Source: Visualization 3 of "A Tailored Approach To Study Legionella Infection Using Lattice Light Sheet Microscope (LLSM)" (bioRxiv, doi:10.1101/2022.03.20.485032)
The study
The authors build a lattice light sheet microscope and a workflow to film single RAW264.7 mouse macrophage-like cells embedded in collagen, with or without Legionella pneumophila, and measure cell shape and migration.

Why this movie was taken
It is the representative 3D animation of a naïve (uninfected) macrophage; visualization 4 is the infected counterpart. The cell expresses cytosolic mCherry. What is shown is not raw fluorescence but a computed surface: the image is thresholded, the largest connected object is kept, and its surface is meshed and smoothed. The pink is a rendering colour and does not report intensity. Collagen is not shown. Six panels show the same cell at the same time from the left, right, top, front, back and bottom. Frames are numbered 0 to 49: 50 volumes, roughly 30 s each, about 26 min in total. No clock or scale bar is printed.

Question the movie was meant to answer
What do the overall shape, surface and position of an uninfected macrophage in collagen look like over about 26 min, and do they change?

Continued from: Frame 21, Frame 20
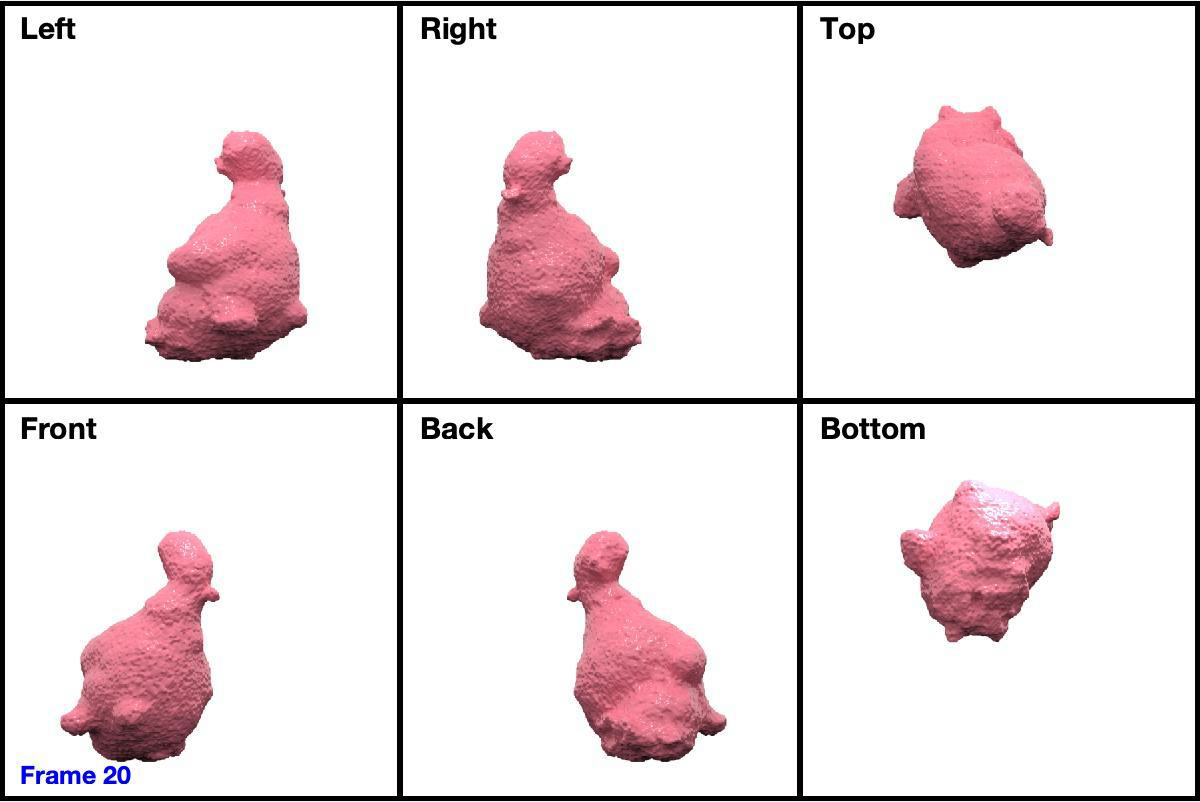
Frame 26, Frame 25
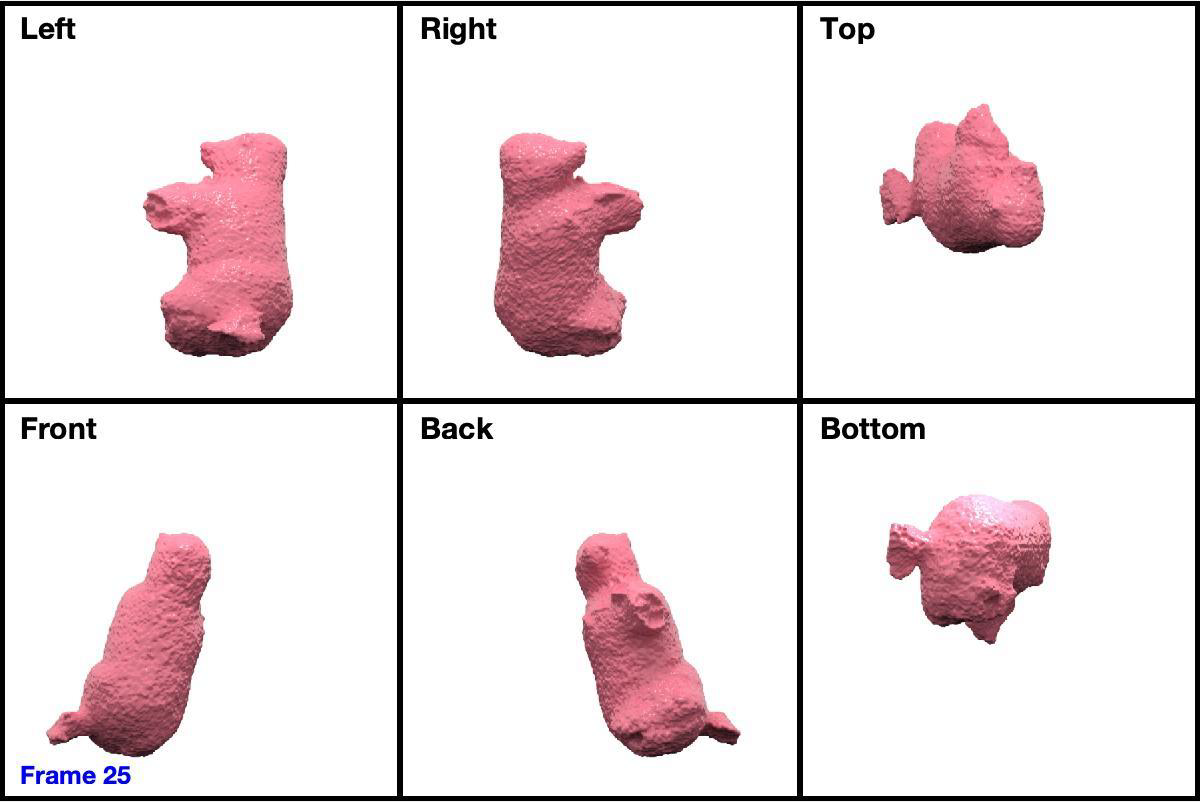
The macrophage abandons its back-directed front and spreads cytoplasm back up its length, changing from a broad-based pear into a column. The ragged basal shelf first narrows to a point, then thickens into a long cone, but shrinks to a blunt stump in the last 30 s. Branched actin probably lost support there while myosin II pulled the contents back, so the re-polarisation I described did not last.

Protrusion shifts elsewhere. A flap emerges below the rear knob, widens into a ragged ledge, and finally becomes a stout arm with a hollowed, rimmed end. This could be a curled ruffle or macropinocytic cup, although no uptake is visible and thresholding can hollow a thin sheet. A flared process also regrows low on the left, near the earlier arm.

The rear neck fills, then partly reappears, showing that the old tail still exchanges cytoplasm with the body. Top and base end near their starting levels, so this vigorous remodelling produces little net advance along the long axis.

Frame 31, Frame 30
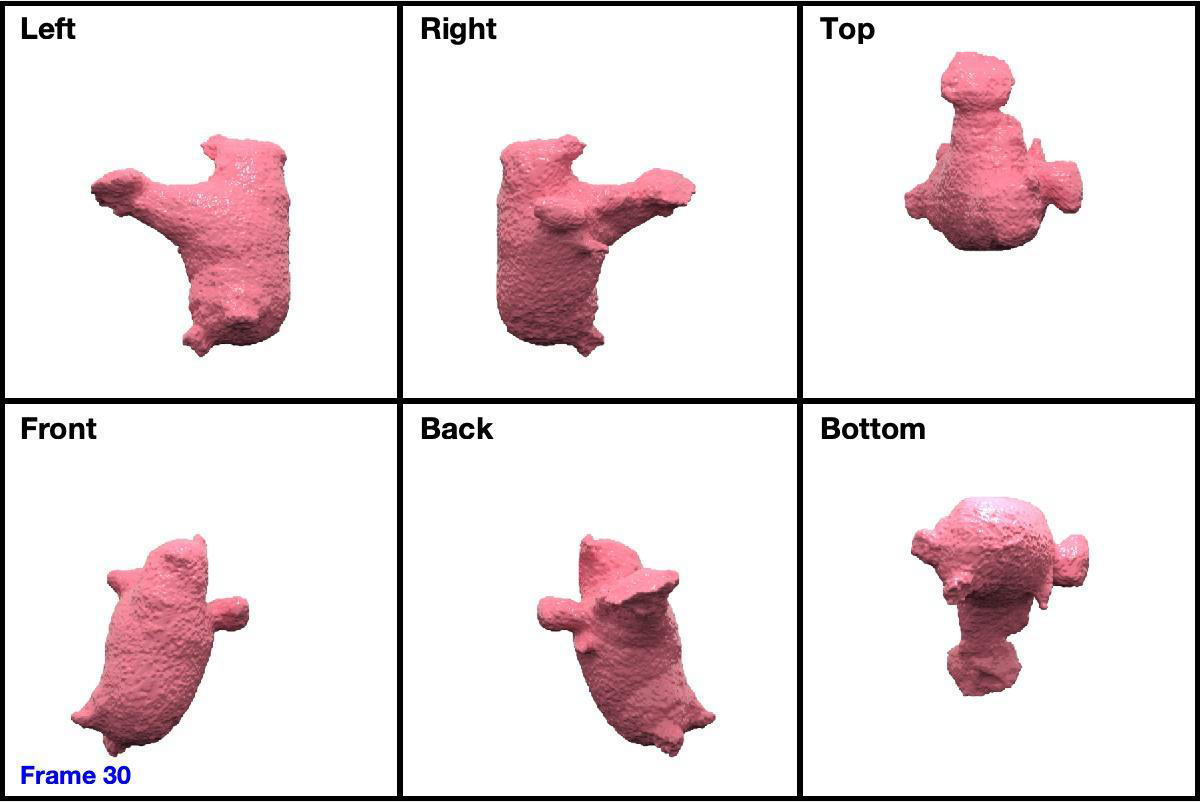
The macrophage now builds its dominant protrusion near its former rear, so front and rear are not fixed identities in this cell. The stout back arm fills its hollowed end and lengthens into a blunt cone within about a minute. It thins and briefly stalls, then extends again with a ragged tip that ends as a broad paddle on a narrower neck. This continued extension weakens my macropinocytic-cup reading. A flattened tip on a thick base fits branched actin spreading a sheet at the end while cytoplasm fills the arm behind it.

A second arm grows on the right flank from a spike to a knob, then a thick, smooth finger. Meanwhile the low left process swells once and shrinks to a point, and the basal stump is largely absorbed, leaving a small foot. Protrusive activity has thus moved upward, perhaps through competition for actin and membrane. The waist crease also smooths by the end, but top and base hardly move: the cell is exploring sideways without yet relocating its body.

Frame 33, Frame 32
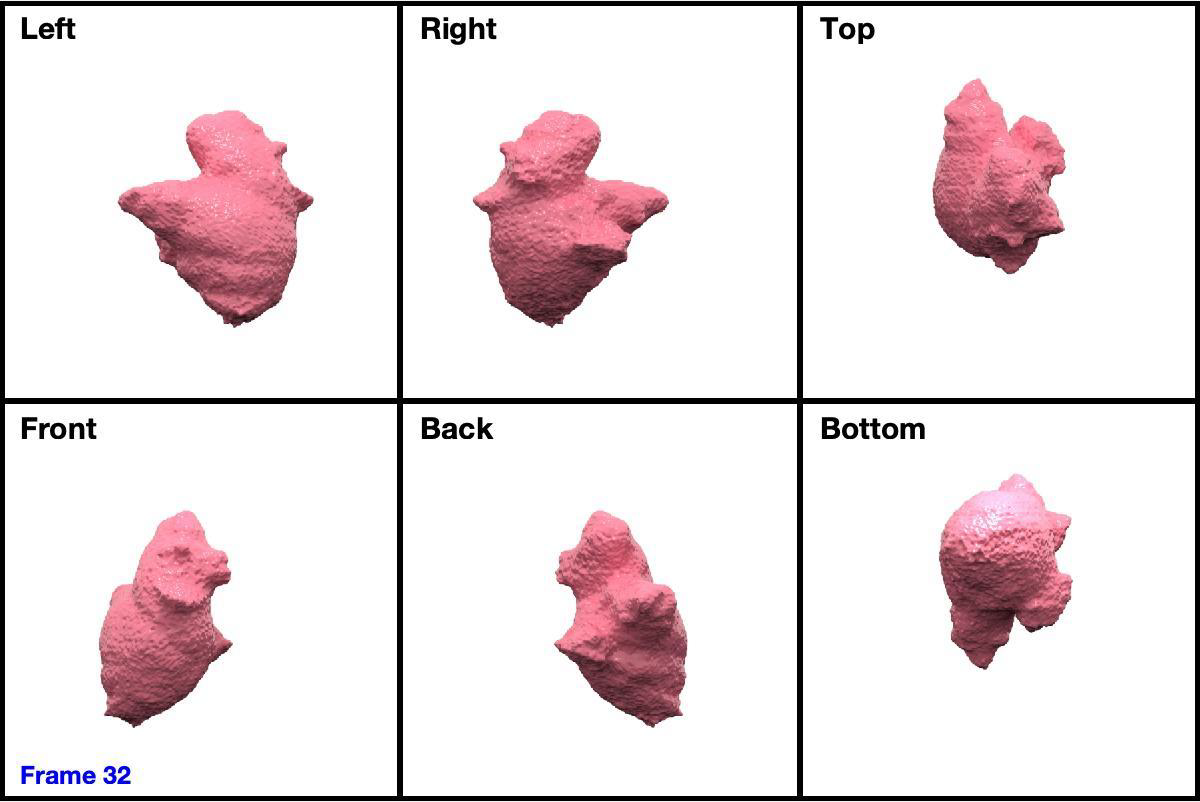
The macrophage now begins to reverse along its long axis: the former rear swells into an advancing upper lobe while the base pulls in. Its top rises and its base lifts over both intervals, and the lower left process is nearly absorbed as the base tapers to a ragged point. This coordinated shift suggests that cortical contraction at the base is driving cytoplasm upward, perhaps with new branched actin supporting the upper lobe, so the body is starting to relocate and not only exploring sideways.

The back arm stays long at first, but its flat-cut end then suggests it reached the edge of the imaged volume, so its full length is unknown. Within the next 30 s it shortens to a cone with a broad root, consistent with its contents draining into the widening body. The right finger collapses to nubs, then a pointed projection forms on that flank. A deep cleft reappears beneath the upper lobe, probably from cortical constriction or a gel pore.

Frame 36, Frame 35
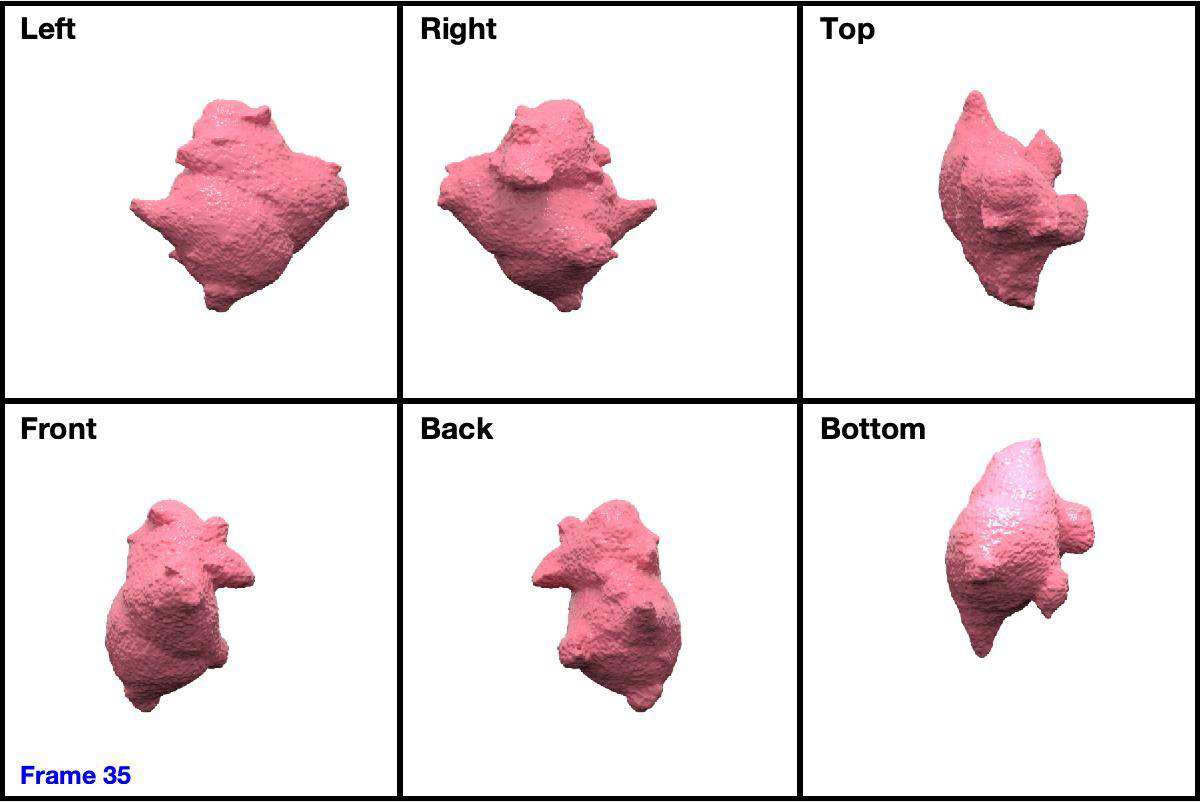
The macrophage turns its upward shift toward its front side, building a broad new protrusion there while the back arm empties. A small front spike widens and lengthens at every interval into a blunt wedge joined broadly to the body, consistent with branched actin spreading along the edge and cytoplasm filling behind it. The back arm shortens to a slender point, so the two sides probably compete for volume.

The upper lobe first draws into a knobbed stalk, then thickens into a broad dome. Its top settles slightly in the last interval, yet remains above its starting level. The base pulls through thread-like tips, then rounds into a small, higher foot, suggesting retraction fibres or lingering contacts being drawn in. The body is therefore still relocating modestly upward, but with a new sideways component.

On the right, a low finger appears within about 30 s and collapses to a rimmed nub by the next volume, while a higher arm persists. The deep cleft largely fills, favouring a transient cortical constriction over a rigid gel pore.

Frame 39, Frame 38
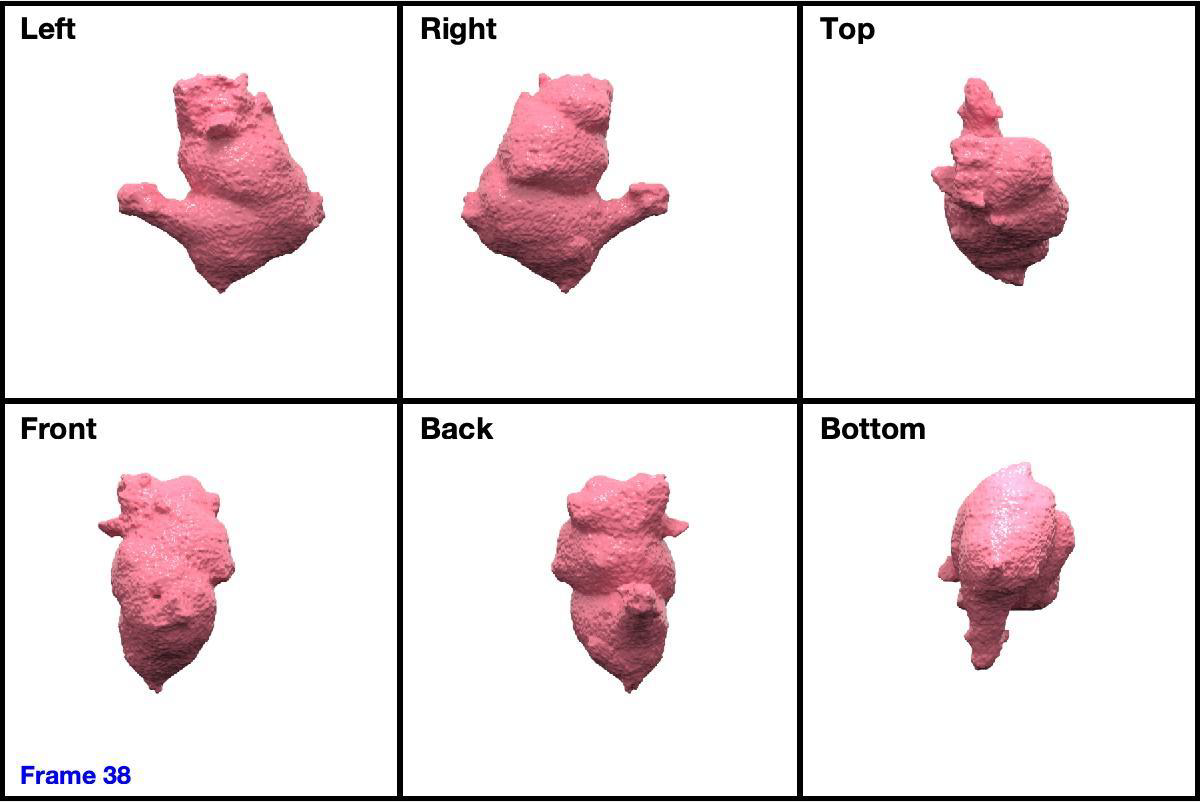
The macrophage resumes its upward relocation, and its base moves before its top. The basal foot lifts and broadens mainly in the first interval, then the upper lobe jumps upward in the second, and both hold their gains in the third. This order fits myosin II contraction at the base driving cytoplasm upward. Because both ends rise by similar amounts, the body is probably moving and not just stretching. The ragged, flared top suggests branched actin is also spreading a ruffling edge there.

The front wedge shortens, mostly in the last 30 s, so it was another transient protrusion. The back arm, which I described as emptying, instead refills into a longer, knob-ended finger, showing that a thinning process can be reused. On the right, the arm rounds and is absorbed into a broad bulge, while a small spike grows from the upper left. The cleft deepens again, leaving stacked lobes, which supports a recurring cortical constriction, although unseen collagen could also pinch the cell.

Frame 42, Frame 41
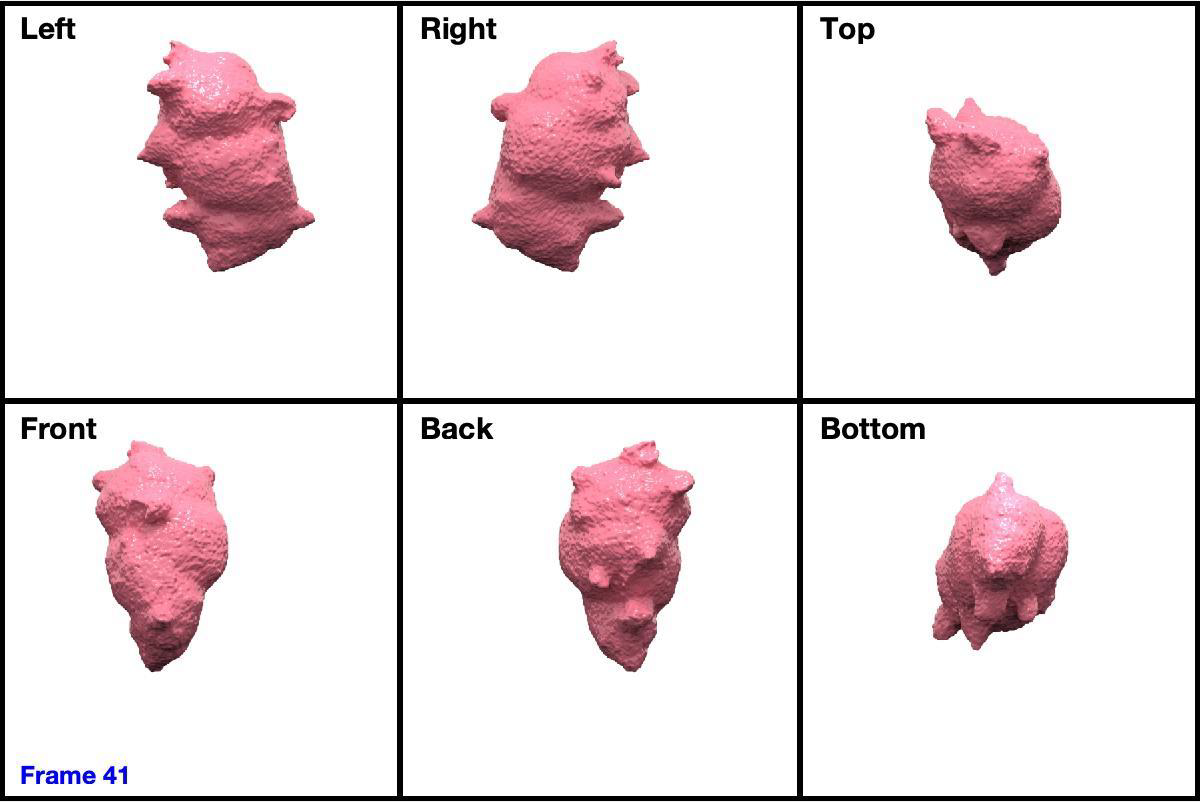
The macrophage continues upward and now moves volume from its base and side processes into a broader upper body. Top and base rise together mostly in the first 30 s, then creep upward, with the top gaining more, so the cell both relocates and stretches slightly. The small upper left spike swells into a broad lobe by the first interval, probably filled by cytoplasm under cortical pressure, then narrows to a knob as short spikes appear on the top and back flank. The front is therefore exploring in several directions, perhaps with local branched actin.

The base narrows while the back arm shortens, abruptly in the last 30 s, and the front wedge shrinks to a spike, consistent with myosin II contraction. The lower crease and these two remnants stay at nearly the same height while the body rises. They may mark contacts or a narrow place in the gel, so my preference for a purely cortical constriction was too strong.

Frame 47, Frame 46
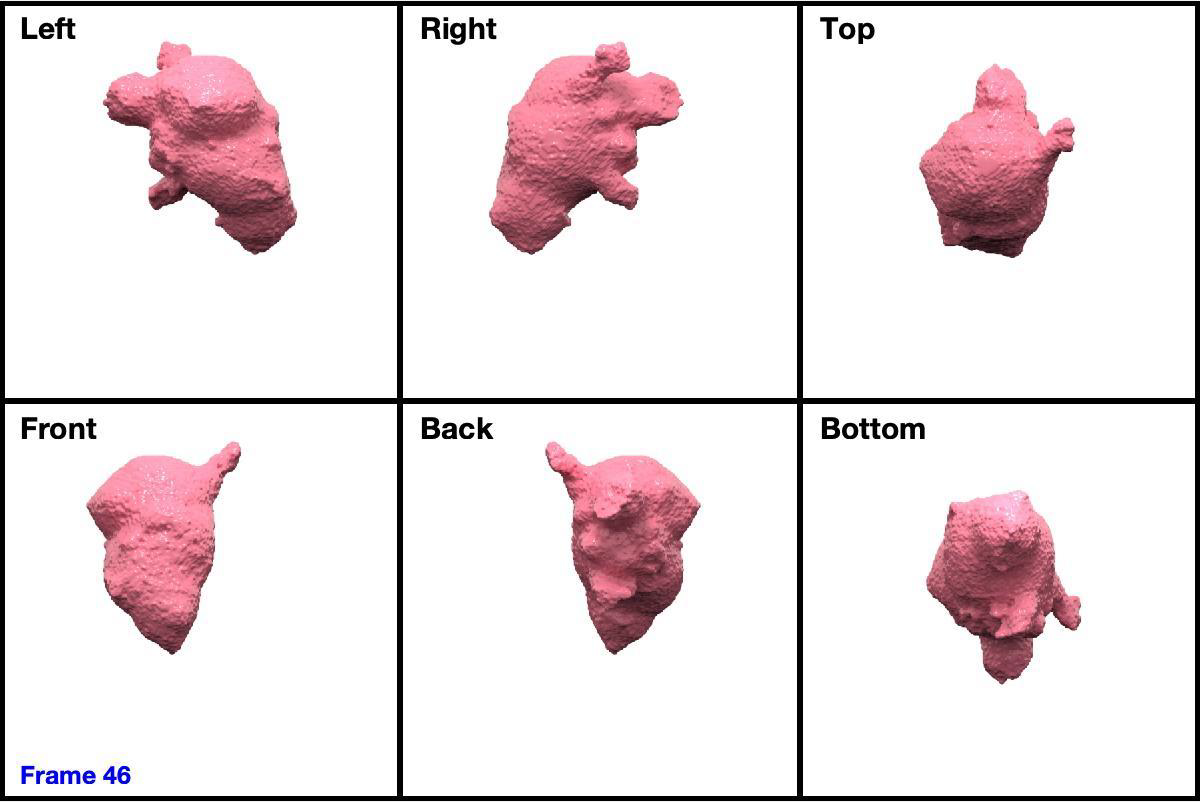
The macrophage re-polarises at its upper end, sending new processes toward its back and right while the base tucks in. A small corner on the upper right first swells into a round lobe over about 90 s, then lengthens and thins into a knob-tipped finger. That order suggests cytoplasm, perhaps under cortical pressure, filled it before actin extended it or contraction narrowed it. The back instead smooths first, its spikes absorbed and its old lower arm dwindling, until two small knobs emerge there in the third interval. Over the next minute the upper one turns ragged and thickens into a blunt arm, while the thin lower one lengthens and keeps a flared or knobbed end. This stepwise growth suggests that branched actin has reassembled there.

The dome's top barely moves while the base lifts slightly and swings frontward, so the upward relocation slows and the cell's axis tilts. A low left knob comes and goes within about a minute. The front spike also disappears and the lower crease softens, so my suggestion that they marked lasting contacts or a narrow place in the gel now looks weaker.

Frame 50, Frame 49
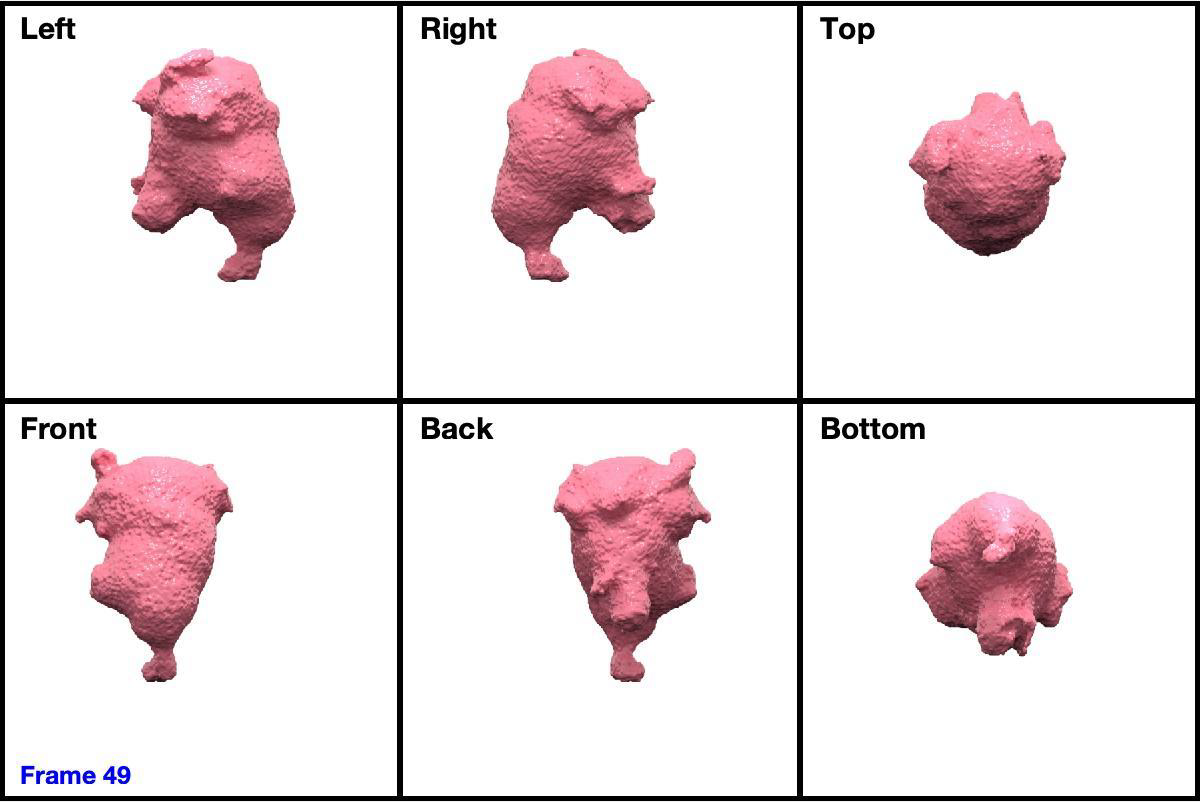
The macrophage withdraws the upper processes it had just built and pushes out lower ones. The upper right finger shortens stepwise to a small corner. The upper back arm first lengthens into a hooked point, then shrinks to a ragged ledge, so the upper re-polarisation I described did not last. Meanwhile the thin lower back process thickens into a stout arm, and the left flank gains spikes, a low bulge and finally a small knob at the top, probably through new branched actin and cytoplasm released by the retracting arms.

The base reverses its lift. It draws out to a knobbed thread by the second interval, as a retraction fibre would, but within 30 s becomes a thick neck with a flared foot. Refilling by cytoplasm or renewed protrusion fits better than passive trailing, although thresholding exaggerates thin necks.

The dome's top stays level, so upward relocation has stopped. Over 26 min, this uninfected cell continually rebuilds its processes and keeps no lasting front. Its midpoint has gone down by roughly two thirds of a cell length and come most of the way back, so only its net displacement is modest.

